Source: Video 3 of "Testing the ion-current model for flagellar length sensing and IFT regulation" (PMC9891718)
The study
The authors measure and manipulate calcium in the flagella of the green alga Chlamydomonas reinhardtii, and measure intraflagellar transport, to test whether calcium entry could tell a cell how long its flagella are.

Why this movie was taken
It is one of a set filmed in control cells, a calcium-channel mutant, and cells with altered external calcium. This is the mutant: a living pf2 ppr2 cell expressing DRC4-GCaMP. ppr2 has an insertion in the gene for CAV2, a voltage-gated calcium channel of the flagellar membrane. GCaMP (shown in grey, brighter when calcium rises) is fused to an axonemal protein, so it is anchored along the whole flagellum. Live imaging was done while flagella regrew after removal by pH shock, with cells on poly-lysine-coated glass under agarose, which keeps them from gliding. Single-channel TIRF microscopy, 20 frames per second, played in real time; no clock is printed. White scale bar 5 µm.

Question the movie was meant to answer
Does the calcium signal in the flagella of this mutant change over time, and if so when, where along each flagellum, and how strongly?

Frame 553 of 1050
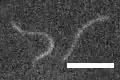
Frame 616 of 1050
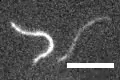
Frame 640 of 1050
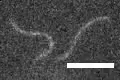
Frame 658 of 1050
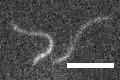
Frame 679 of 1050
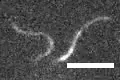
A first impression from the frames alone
A slow, weak, half-length rise becomes a whole-flagellum burst within one 50 ms frame in the CAV2 mutant. Seen: calcium builds slowly in the lower half for about 0.4 s. In frame 658 the upper arm is still near rest, and in frame 659 the whole flagellum is bright to the outer end. Inference: recruiting 4-5 µm in 50 ms is too fast for motors or for buffered calcium diffusion from the lower half, so a threshold-triggered electrical signal opening channels along the membrane is likely. That needs a voltage-gated or otherwise regenerative conductance, although the known flagellar voltage-gated calcium channel is disrupted. Residual CAV2 or another channel must carry it.

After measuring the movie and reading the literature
Calcium bursts sweep along a channel-mutant flagellum
In one algal cell with a disrupted flagellar calcium channel, whole-flagellum calcium bursts still occur, but most of those timed (9 of 12) swept along the flagellum over roughly a tenth of a second, and the reported one-frame jump hides a frame that could not be seen.

What could not be tested comes first. Membrane voltage, channel identity and residual CAV2 protein are not in these movies, and file frame 658 is not in the decoded set: asking for it returns 657. The claim of a jump within one 50 ms frame is therefore not confirmed. Frame statistics and the time bar of Figure 3A suggest that 657 and 659 are 100 ms apart with one recorded frame between them.

The burst itself is real. Calcium rises in the base half for about 0.2 s while the outer half stays near rest, then the whole left flagellum is bright, also on unsaturated pixels beside the axis. The other flagellum does not change with it.

Other bursts of this cell show what the gap may hide. At frame 111 the base half is full, the middle partly filled and the outer end at rest; at 261-267 a front climbs for about 220 ms; at 519 it starts from the tip. Of 12 bursts that could be timed, 7 were base-first, 2 tip-first and 3 could not be told from a simultaneous rise. Off-axis the split was 5, 2 and 4 of 11. The reported event is unresolved off-axis (p=0.076) and base-first on clipped pixels, so it decides nothing alone.

The speed argument is weak. Most fronts ran at about 30-120 micrometres per second; passive calcium spread in an ependymal cilium was 22 (PMC4714969). Diffusion with further local entry is enough for most, though the fastest and the unresolved bursts leave room for an electrical contribution. The base-half rise is no trigger: activity before bursts was not raised (p=0.36), 8 of 10 large left rises and 18 of 19 right rises led to no burst.

Similar bursts occur with CAV2 intact and are absent in the one EGTA movie. The source paper plots this movie, says influx persists in ppr2 and notes the distal deficit; some bursts in Figure 7 supplement 1 are visibly slanted, tip first. Persistence without normal CAV2 is thus the paper's own point.

What remains is a lead: resolved bursts started mostly at the base here (7 of 9) but at the tip in one control and one high-calcium cell (12 of 12, with 10 unresolved). That would fit loss of distal CAV2, but it rests on one cell per condition, and key earlier papers could not be read.

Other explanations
1. Threshold-triggered electrical signal opening channels along the membrane (first reader): about 20 %. For: unresolved onsets (3 of 12 or 4 of 11), the high-end speeds, and strong electrical coupling of short cilia (shown in ependymal cilia). Against: graded fronts in 9 of 12 timed bursts and no reproducible base-half threshold (8 of 10 left rises and 18 of 19 right rises failed). Uneven channel density under a voltage trigger could mimic a gradient and is not excluded.
2. A base-half flicker followed by an unrelated full burst: about 10 %. For: flickers are no more common before bursts than at random, and 659 is unresolved off-axis. Against: at 111 and 261-267 the base rise is continuous with the advancing front.
3. Residual functional CAV2 carries the spread: compatible with the best explanation, not testable here. The allele was confirmed by PCR; I found no protein check in the passages read.
4. Artefact making the burst itself: under 5 %, because the other flagellum does not change with it. Missing frames and saturation do account for much of its apparent single-frame speed.

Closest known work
Nearest: PMC9891718 (opened). Same movie; bursts in ppr2 and the distal deficit are reported. Left over: the timing and direction of onset.
PMC4714969 (opened in passages): calcium uncaged at an ependymal cilium base travels at 22 +/- 3 um/s. Same kind of spread along a cilium; differs in organism and in being passive.
PMC3555763 (opened, abstract): independent calcium elevations in each Chlamydomonas flagellum by TIRF; no speed, no ppr2.
PMC13505981 (opened in passages): calcium-spike kymographs in Chlamydomonas; no propagation found in the passages read.
PMC11621555 (opened in passages): ppr2 switches waveform less often (1.6-fold); no spike imaging found.
Collingridge 2013, Fort 2021 and Fujiu 2009 were not found in the searchable collection and were not read; they may already report propagation.

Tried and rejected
Against the first reader: single 50 ms step, base-half trigger. Against my own reading: simultaneous rise not rejected for 3 of 12 or 4 of 11 bursts; event 659 changes with method; 611 and 35 also change class between checks. My first control comparison (11 of 11 tip-first) selected bursts by distal jumps; repeating it neutrally gave 12 tip, 0 base, 10 unresolved. No duplicates or splices among decoded frames. Video 9 timing dropped because IFT tracks contaminate it.

